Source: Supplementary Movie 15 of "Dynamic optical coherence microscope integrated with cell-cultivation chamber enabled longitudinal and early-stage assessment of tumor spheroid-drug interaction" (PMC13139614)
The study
The authors place a cell-culture chamber (37 °C, 5% CO2) under an OCT microscope and repeatedly image human breast cancer (MCF-7) spheroids, untreated or given doxorubicin, tamoxifen or paclitaxel, without labels.

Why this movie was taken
It belongs to the high-time-resolution series, in which one spheroid per session is imaged automatically. This spheroid, grown for five days, received 10 µM tamoxifen and was moved to a flat-bottom well. All three panels are cut-away 3D renderings of the same spheroid, shifted to the image center. Left: OCT intensity (gray, structure). Middle: LIV, the variance over time of the OCT signal. Right: OCDS, how fast the signal decorrelates. In both, green is high and red is low; they are used as readouts of motion inside cells. The static well bottom gives low LIV. Volumes were taken every 30 min for 100 h; the clock is printed in hours. The scanned field is 1 × 1 mm; no scale bar is visible.

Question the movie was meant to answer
Do the spheroid's shape and its LIV and OCDS patterns change during tamoxifen treatment, and if so when and where?

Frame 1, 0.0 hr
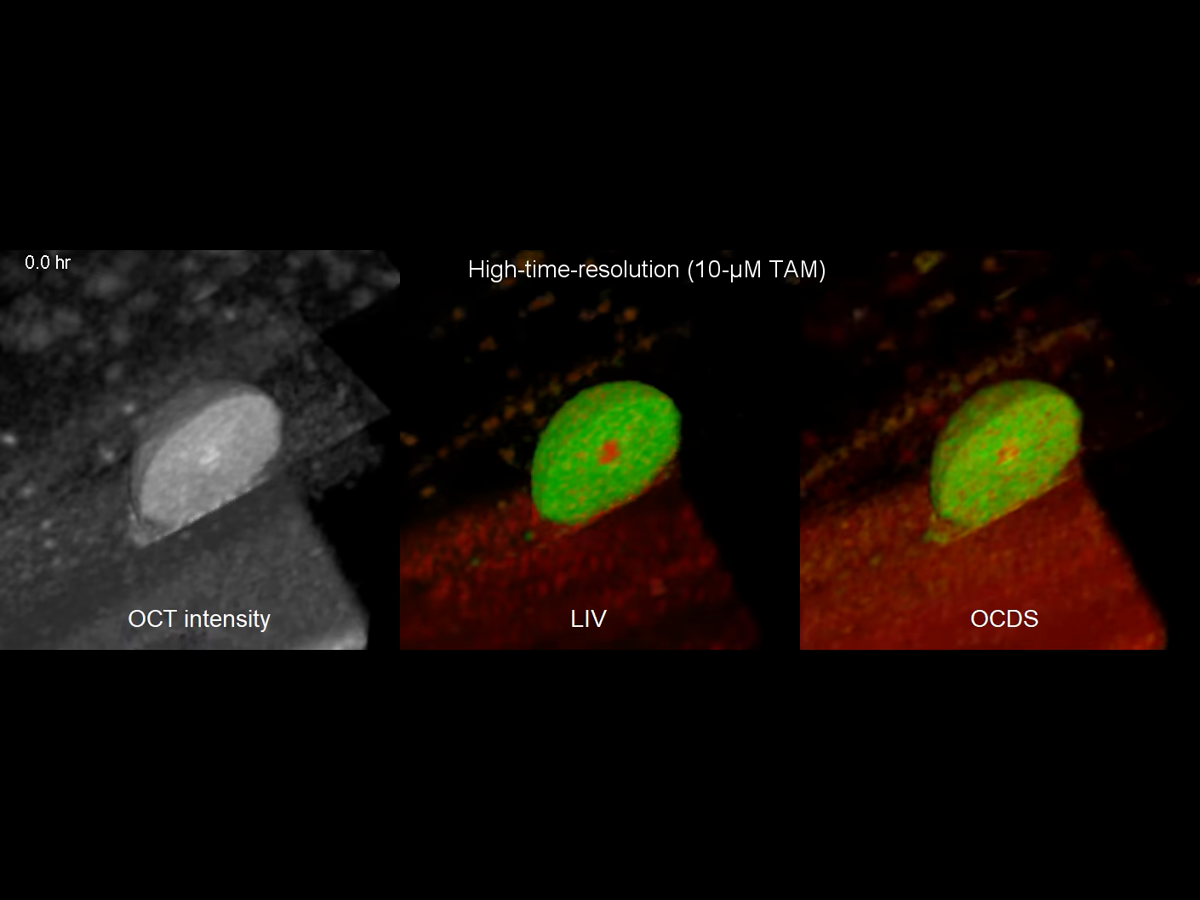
This MCF-7 spheroid is a packed mass of estrogen-receptor-positive breast cancer cells, held together largely by E-cadherin junctions and fed only by diffusion from the medium. Cells near the surface normally receive ample oxygen and glucose, while those at the center are the first to run short. Inside living cells, ATP-driven transport and a restless cytoskeleton keep organelles moving, which makes scattered light fluctuate; LIV and OCDS read that motion indirectly and do not measure viability itself.

At the start the spheroid is compact and smooth-edged, and its cells are active almost everywhere, with LIV high from the rim to near the middle and OCDS mostly high but more mottled. Only a small central core has low LIV, with reduced, patchy OCDS, and the same spot scatters more strongly. This is probably a pocket of starved, dying or dead cells with condensed contents, formed during five days of growth rather than by the drug. A small clump at the base may be loosely attached cells or debris.

Tamoxifen competes with estrogen for its receptor and slows proliferation; at 10 µM it is also known to disturb membranes and mitochondria and to kill cells independently of the receptor. The test is whether activity falls, and whether loss spreads from the core or begins at the drug-exposed rim.

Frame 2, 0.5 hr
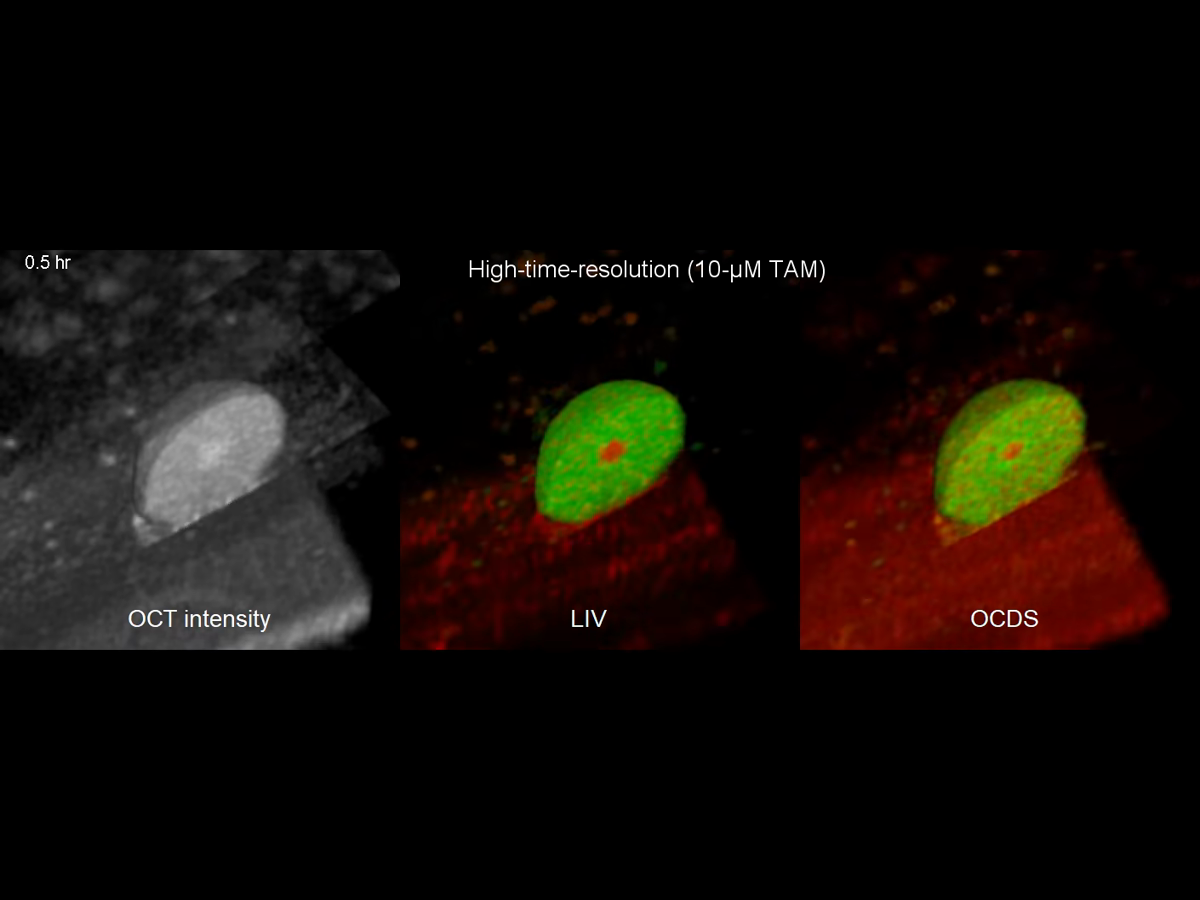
The spheroid's cells keep up their internal motion through the first half hour, and the mass stays compact, with the same smooth outline. LIV remains high from the rim to just outside the small quiet core, and OCDS is still mostly high, so the cells that meet tamoxifen first show no loss of activity. The core looks slightly more sharply low in OCDS and less bright in OCT intensity, but one time step cannot separate that from a small shift in the cut plane.

This quiet start argues against rapid, wholesale membrane damage. It says little about estrogen-receptor blockade, which works through changed gene expression and slower cell cycling and usually takes many hours to show. The drug may also still be diffusing and partitioning into the outer cell layers. The core, already present at the first volume, still fits a nutrient-starved center better than an early drug effect.

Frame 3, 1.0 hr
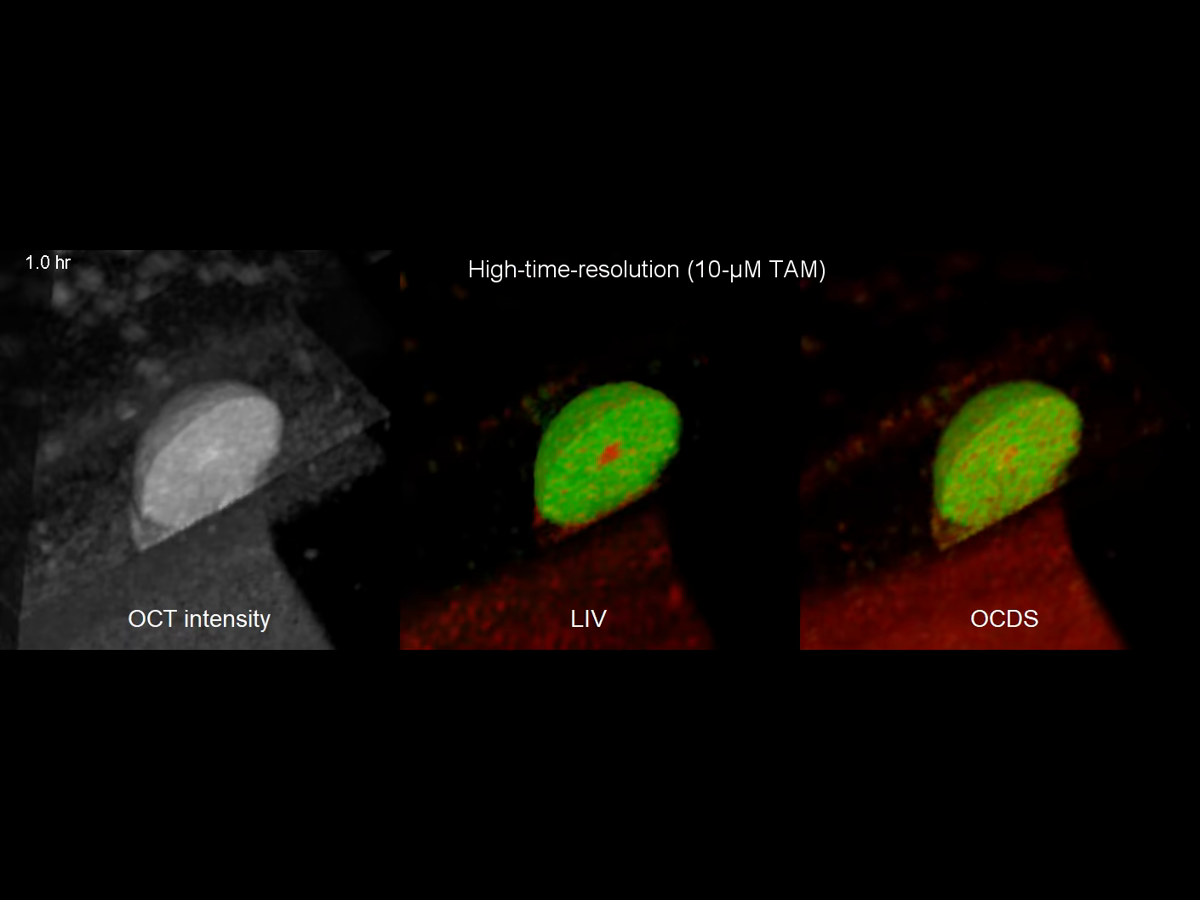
The spheroid's cells show no clear response to tamoxifen at one hour: the mass keeps its compact, smooth outline, and LIV stays high from the surface to the edge of the quiet core. The outer cells, which meet the drug first, are evidently still moving their contents, so any early receptor blockade or mitochondrial stress has not measurably slowed them.

The core stays small and low in LIV, but its OCDS patch has broken up into the surrounding mottle. The sharper OCDS core at 0.5 hr was therefore probably fluctuation or a slightly different cut, not the start of a spreading loss. The cells there may be a mixture, some nearly still and others with weak residual motion, which would leave LIV low while OCDS varies. Slightly coarser OCDS mottling elsewhere is too small a change to call a drug effect.

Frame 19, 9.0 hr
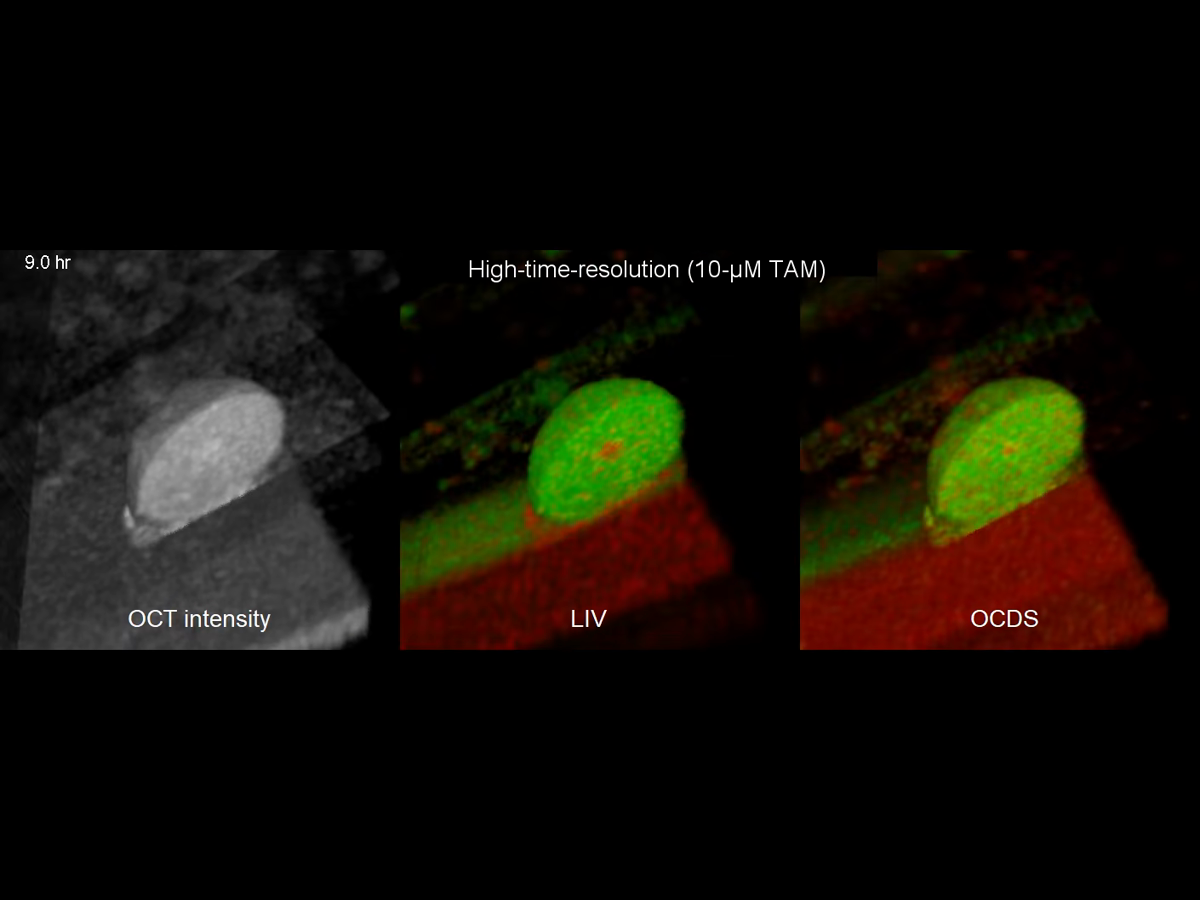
The spheroid's cells keep their contents moving through nine hours of tamoxifen. The mass stays compact and smooth-edged, with high LIV and mostly high OCDS right out to the drug-exposed rim, so neither an inward-moving loss nor disaggregation has begun. Receptor blockade could already be changing transcription and slowing entry into S phase without stopping organelle transport. Continued motion also suggests that most cells still make enough ATP, despite any mitochondrial stress.

The quiet core stays small and central in LIV, but its low-OCDS patch is fading: it is sharp at 2.5 hr, almost gone at 5.5 hr and only faint at 8 to 9 hr, while OCDS rises a little in the cells around it. What remains at the center probably still fluctuates weakly, but faster. The study's untreated spheroid (Supplementary Movie 13) loses its OCDS patch over the same hours and keeps its LIV core, so tamoxifen need not be the cause; recovery from transfer to the new well is one possibility.

At 9.0 hr the core's LIV is less sharply low, but signal outside the spheroid and over the well bottom changes abruptly too, so probable sample motion or a reference shift prevents calling this recovery.

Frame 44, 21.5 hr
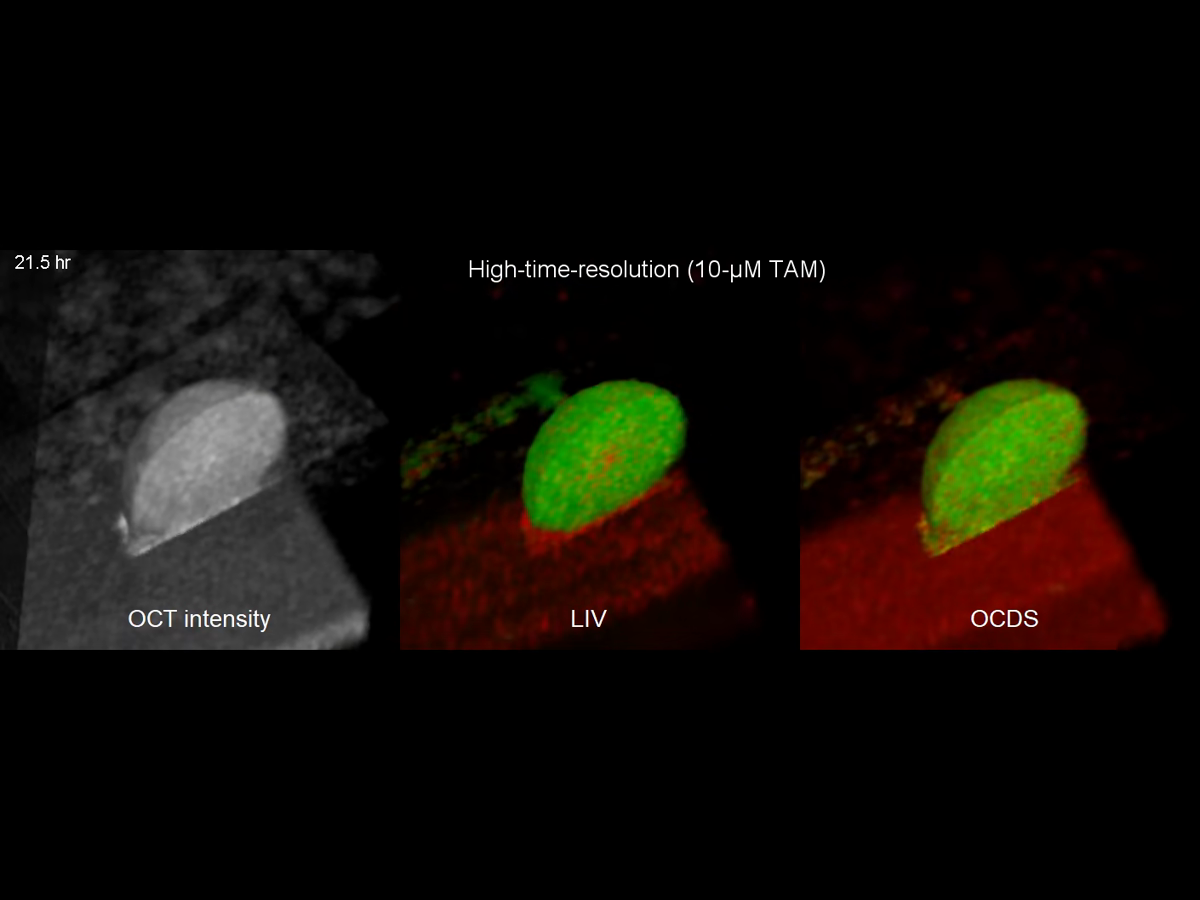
The spheroid is still enlarging after nearly a day of tamoxifen: its visible outline covers roughly 15 to 20% more area than at the start, while the mass stays smooth and cohesive. Division or cell enlargement has evidently not stopped, and cell-cell adhesion has held. LIV stays high to the rim and OCDS has risen slightly almost everywhere, so any receptor blockade is not yet visible as lost motion.

The center is changing. The quiet core is compact in LIV until about 16.5 hr, then loosens into scattered low-LIV specks among active cells. The innermost spot has higher LIV than at the start, but the tissue just around it has slowly lost LIV, so the quiet zone is being diluted and broadened rather than erased. Its OCDS patch and most of its bright scattering have faded. Condensed remnants may be dispersing or mixing with neighbors, while more inner cells begin to move with smaller amplitude as the growing mass is less well supplied.

The untreated spheroid (Supplementary Movie 13) also broadens its low-LIV zone over these hours, though it keeps a tighter core, so this need not be a drug effect. A slowly drifting cut plane could contribute.

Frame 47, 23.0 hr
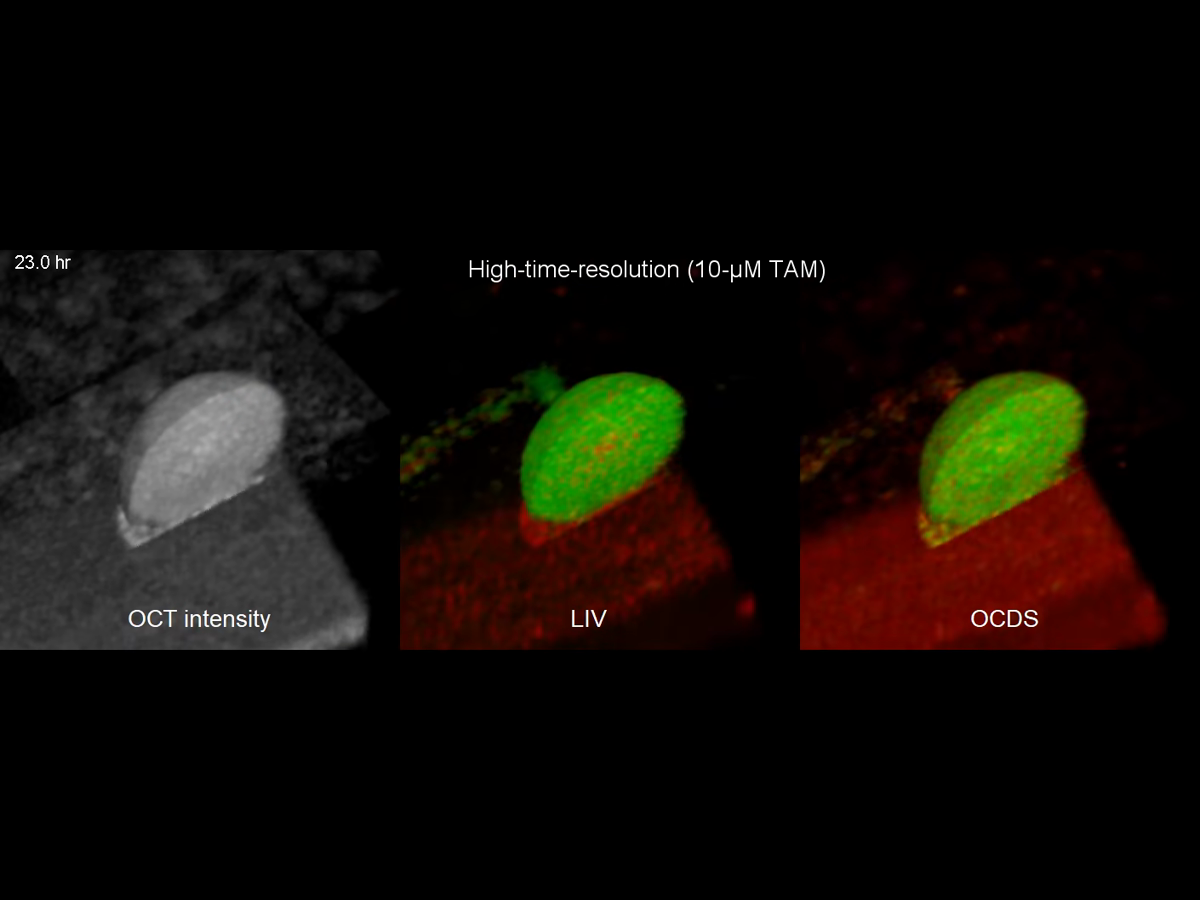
The spheroid's cells hold steady from 21.5 to 23 hr: they keep their internal motion out to the drug-exposed rim, and the mass stays smooth and cohesive. Nearly a day of tamoxifen has therefore still not produced visible loss of activity or shedding of the outer cells, though cell cycling could be slowing unseen.

The center remains a mixture, with low-LIV specks scattered among active cells and little matching loss in OCDS. The specks gather slightly at 22.5 hr and spread again by 23 hr, which is no more than fluctuation. Their persistence suggests that some nearly still cells or remnants remain there, so the loosened core has not regained full activity, and it shows no further spread over these ninety minutes.

The small clump at the base keeps low LIV beside the active spheroid, which fits dead cells or debris better than healthy attached cells. Its brief LIV rise at 22.5 hr coincides with changed signal in the surrounding medium, so slight sample motion is more likely than revival.

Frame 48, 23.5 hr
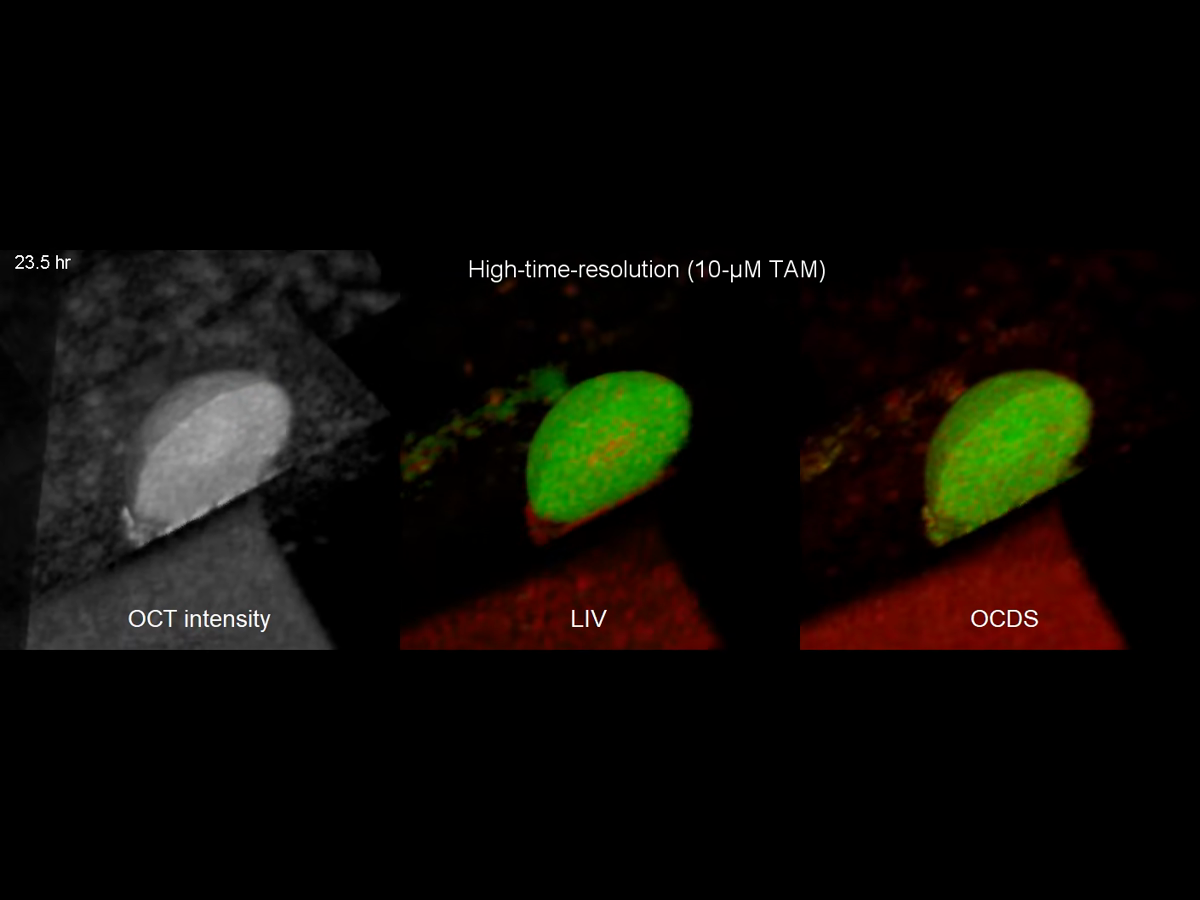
The spheroid's cells show no convincing response between 23.0 and 23.5 hr. Their internal motion still gives high LIV and mostly high OCDS out to the drug-exposed rim, and the smooth, cohesive outline shows that tamoxifen has not loosened the outer layer. In the center, nearly still cells or remnants remain as low-LIV specks, a little more clustered but within their earlier fluctuation, and OCDS again shows no matching core.

A dark band now separates the spheroid from the well bottom, but this is probably not cells detaching or rounding up. The base keeps its straight lower edge and its low-LIV clump, while the well bottom and the signal from the medium change at the same time, so a shift in sample position or rendering is more likely. OCDS in the outer cells is, if anything, slightly higher than half an hour earlier, so nothing suggests slowing there.

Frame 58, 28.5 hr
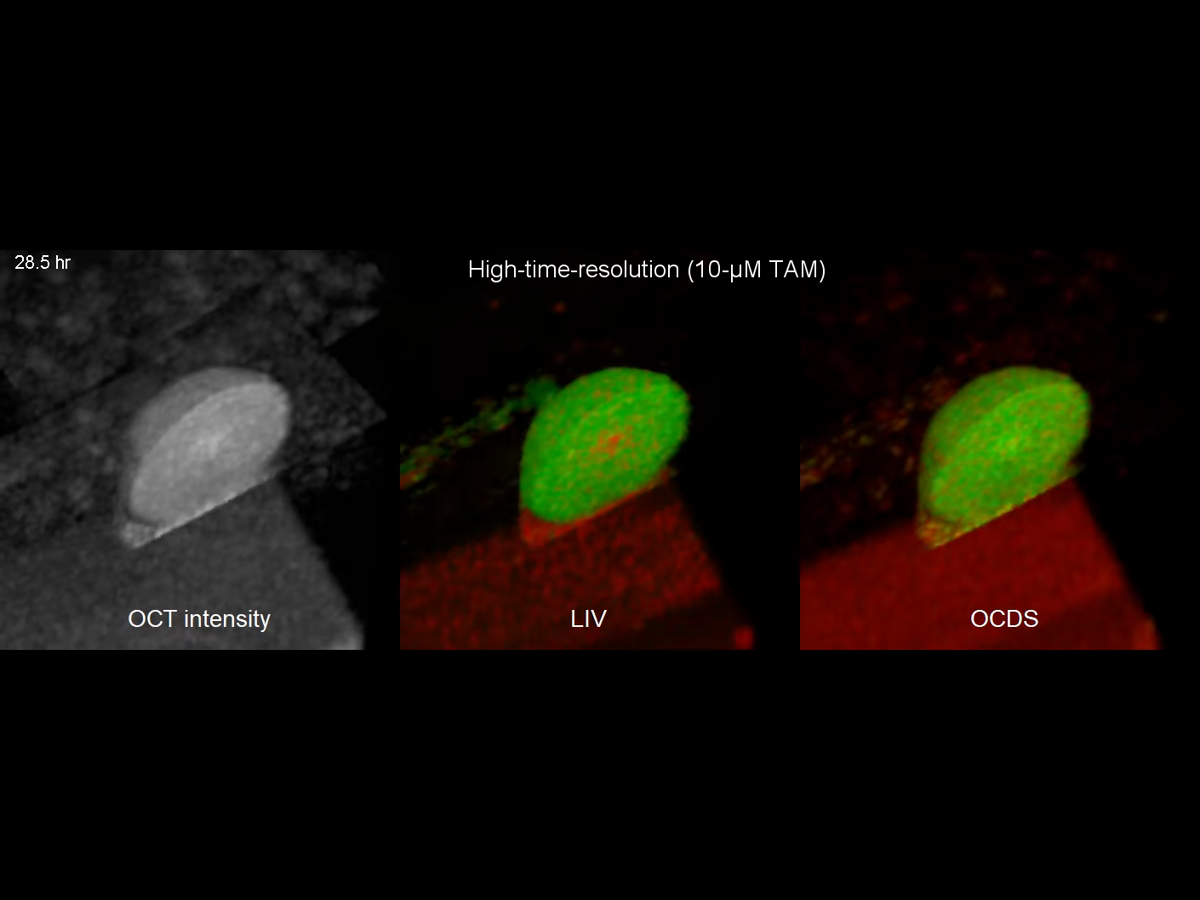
The spheroid's cells still move their contents right out to the drug-exposed rim at 28.5 hr, and the mass stays smooth and cohesive, so tamoxifen has caused neither spreading loss nor shedding. The dark band above the well bottom disappears by 27 hr with no change in the spheroid's shape, which supports a shift in sample position or rendering rather than detachment.

At the center, the nearly still cells or remnants vary from scattered to clustered, then form a tighter low-LIV patch at 28 to 28.5 hr, where OCT intensity is also slightly brighter. Condensed, dying contents could do this, but the patch is no larger than the original core and must persist to count as re-formation. OCDS stays high there, so any residual motion is probably weak in amplitude yet fast enough to decorrelate the signal.

The outer cells keep OCDS as high as at 23.5 hr and higher than at the start, so the speed of their internal motion has not fallen. Whatever tamoxifen is doing to receptor signaling or mitochondria in these cells, organelle transport is still well supplied with ATP.

